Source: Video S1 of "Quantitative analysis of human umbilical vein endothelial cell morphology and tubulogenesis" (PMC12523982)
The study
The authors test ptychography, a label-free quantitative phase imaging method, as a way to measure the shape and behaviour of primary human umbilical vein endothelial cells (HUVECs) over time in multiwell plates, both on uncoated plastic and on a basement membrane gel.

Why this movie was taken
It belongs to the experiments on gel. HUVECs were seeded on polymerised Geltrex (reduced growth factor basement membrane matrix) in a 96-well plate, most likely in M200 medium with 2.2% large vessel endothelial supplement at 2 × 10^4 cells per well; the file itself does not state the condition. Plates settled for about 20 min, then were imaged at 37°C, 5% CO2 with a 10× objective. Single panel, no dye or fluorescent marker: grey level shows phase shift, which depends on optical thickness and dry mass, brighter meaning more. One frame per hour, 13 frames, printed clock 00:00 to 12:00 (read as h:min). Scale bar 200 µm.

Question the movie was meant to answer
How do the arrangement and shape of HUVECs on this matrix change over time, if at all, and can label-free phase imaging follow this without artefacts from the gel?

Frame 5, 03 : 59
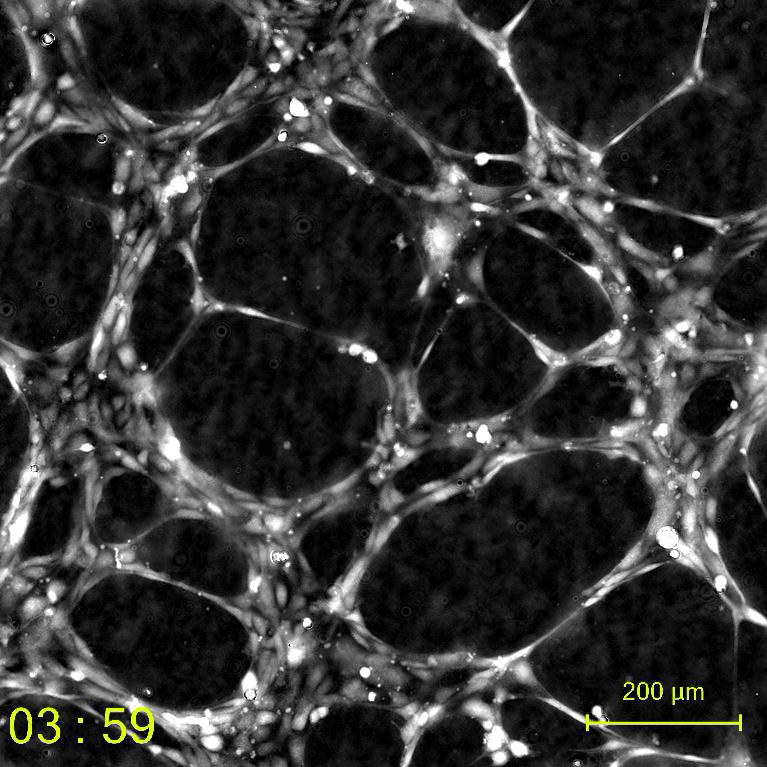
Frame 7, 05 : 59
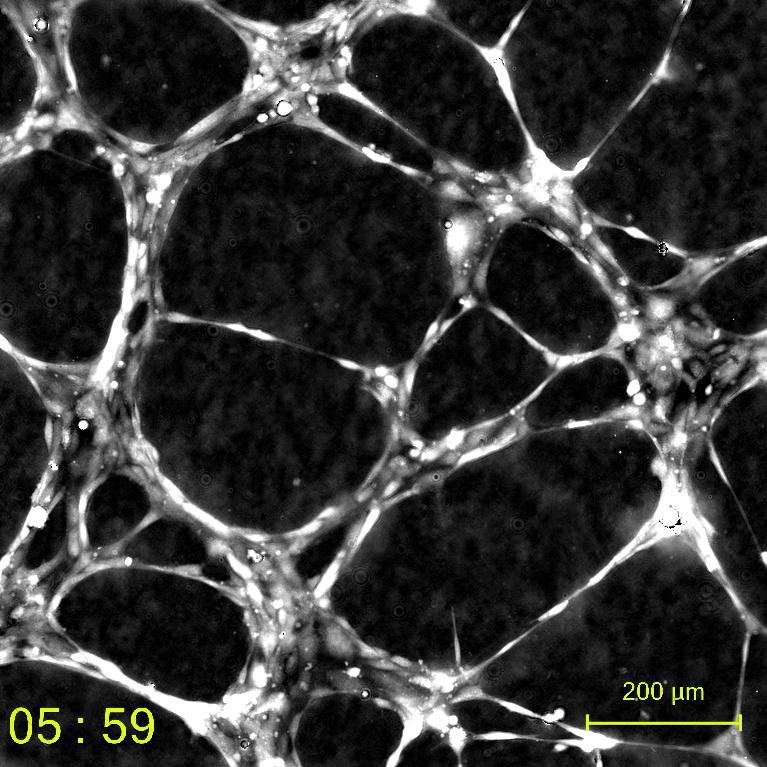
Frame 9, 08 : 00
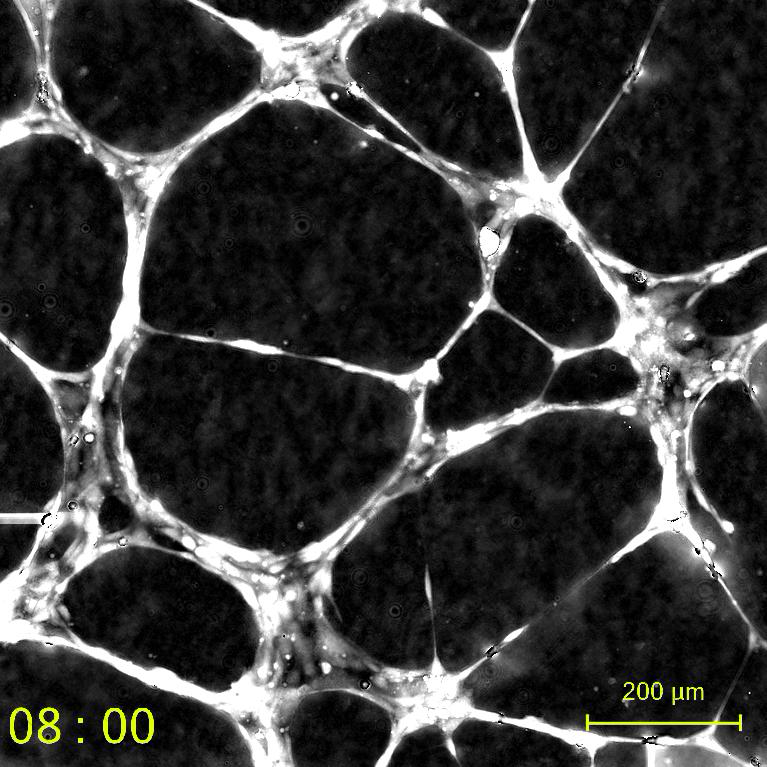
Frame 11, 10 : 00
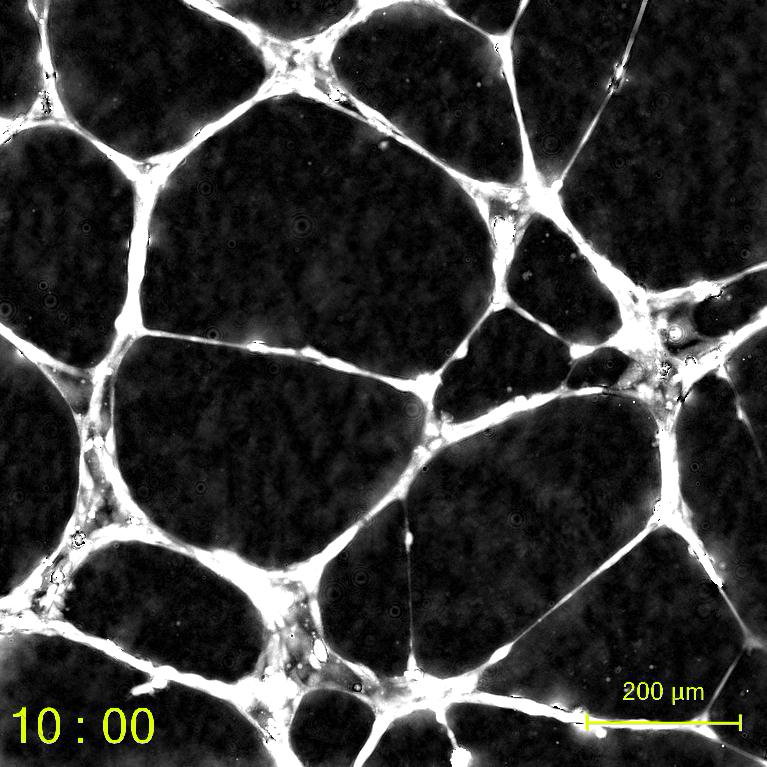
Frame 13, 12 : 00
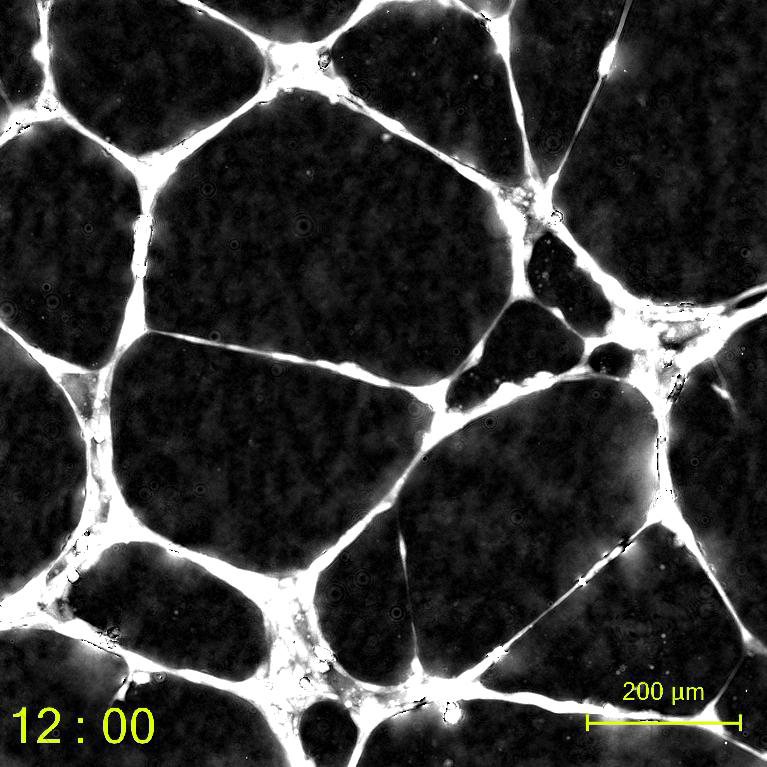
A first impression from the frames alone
A cell-like swelling crosses open gel along a very thin thread and stalls before the far cord. Seen: a faint spike hangs from the central cord at 04:59, a process leaves the lower cord at 05:59, and a continuous faint thread is present by 07:00. A swelling then advances from about 35 to about 160 µm from the lower cord by 10:00, stops and becomes drawn out; the central cord forms a small cone at the attachment. Inference: a cell may be following a filament already there. One untested origin is a retraction fibre or pulled matrix strand left when the mesh widened and its upper cord shifted away around 03:59, so a new link could reuse the trace of an older contact. Alternatives are a newly extended protrusion with its nucleus following, or two opposed processes meeting.

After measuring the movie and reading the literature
Cell crosses empty gel along a faint thread
In one hole of a network of blood-vessel cells on gel, a cell-sized body leaves a cord at about 6 hours, moves some 130 µm along a very thin thread already stretched out ahead of it, and stops about 50 µm short of the opposite cord, leaving a new fine bridge.

First, what is missing. Nothing in this movie is labelled, and frames are an hour apart, so whether the moving body holds a nucleus, whether the thread is membrane or matrix, and whether it guides the cell are untested. A test for a thread already spanning the hole at 04:59 came out against it. And this is one event: about one of 12 gel regions lying wholly in view gained such a bridge.

The motion itself is plain. Endothelial cells on this gel gather into cords around holes that mostly widen. At 05:59 a thin process stands about 67 µm out of the lower cord of one hole, with a thick body at its base. The body's centre is then 32, 94, 125 and 159 µm from that cord at 07:00, 08:00, 09:00 and 10:00. It stops about 48 µm short of the upper cord, slips back some 19 µm and stretches from 21 to 40 µm long, with a tether behind it. Size, rounding and origin fit a single cell. Drift and saturation do not explain it.

Ahead of the body there is a thread. At 07:00 it beats every line in 111 empty windows. At 05:59, with the body still at the cord, the raw image shows nothing in the gap, but once the gel's fixed texture is removed a line on the path set only by its two ends exceeds the 99th percentile of some 561 windows with all 20 backgrounds tried. At 04:59 only a short spike on the upper cord is secure. A longer fitted path did not survive the fixed-path retest: 0 of 20. A stripe at 03:59 stands out locally, not against texture elsewhere.

The simplest account is that a fine process from each cord met by about 05:59, and the lower cell then moved its body along the joined link. A remnant of an older contact remains possible, but less likely; the hole had been open there since 01:00-02:00.

The source paper shows this structure: it is the arrowed 'extremity' and 'branch' of Figure 7, with a caution about telling branches from segments. The 9 h overlay stops in mid-hole while a faint thread continues in the movie, though only just above the null by score. The moving body is not described; Figures 2, 8, 9 and S1 do not show it.

Late connecting extensions and strand guidance are known on synthetic fibres (PMC6327038). What is left is one hour-by-hour case on basement membrane gel.

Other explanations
1. Leftover retraction fibre or matrix strand, the first reader's idea (0.2). For: faint stripe at 03:59 from a notch in the upper cord; fitted frame 6 path. Against: fixed-path test in the lower part of frame 6 negative; stripe below texture elsewhere; cord tracking too weak to link stripe and spike (r 0.56 and 0.48); the mesh was already open here at 01:00-02:00, so no trace specific to 03:59 is shown. Not excluded: a strand dimmer than texture, or one lying on a different line at 04:59.
2. The lower cell alone grows the thread into empty gel (0.15). For: lower process is the thicker and the body follows it; raw frame 7 gap looks empty. Against: upper spike exists first; signal in the gap ahead of the tip at 05:59.
3. Debris, fluid or material sliding on a strand rather than a cell (0.1). For: no nuclear label, summed grey varies 1.5-fold. Against: cell-like size, rounding and re-stretching, origin in a cord, trailing tether.
4. Imaging artefact: under 0.03 for the body and the 07:00 thread; about 0.05 for the 05:59 gap signal; about 0.3 for the 03:59 stripe.

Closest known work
Nearest: PMC6327038 (opened): HUVECs on Matrigel and on synthetic fibres. On fibres, further extensions making new connections occur through 24 h, and aligned fibres up to 300 µm are proposed to guide extension. Left as new here: one body followed hour by hour across a basement membrane gel on a link already spanning the hole. Differs: those statements concern synthetic fibres.

PMC6834294 (opened): Matrigel holes enlarge and merge as thin clusters break, without sprouting under their conditions; here one hole is divided late. It cites Vernon 1992 on traction-reorganised matrix, not read.

PMC7411154 (opened): HUVEC Matrigel networks scored by connected branches; no cell transit.

PMC3738846 (opened): model of matrix-guided endothelial migration; no such data.

PMC6779758 (opened): HUVEC 11 µm/h in collagen, sprout tips 5-6 µm/h in fibrin; slower, different setting.

PMC4476149 (abstract only): endothelial nanotubes over 100 µm; no body travelling on one.

PMC2527280: not in the open collection.

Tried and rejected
- A thread spanning the mesh at 04:59: my first fitted path was chosen after looking; on a path fixed by its ends it failed in 20 of 20 backgrounds. Claim withdrawn. The fixed path assumes that the lower root did not move between 04:59 and 05:59, which I could not verify (lower cord match r 0.48).
- Raw-image search for the 05:59 gap: negative; kept as evidence against. Injected lines showed low sensitivity.
- First control region in a check contained the 03:59 stripe; searched again over full width. Seam rejected.
- Second example in the lower-right, mid-left and top-right strands: swellings present, but on established strands; identity cannot be followed hourly. None counted.
- Mesh count is by one grey threshold that misses some thin strands; bridging was judged by eye.

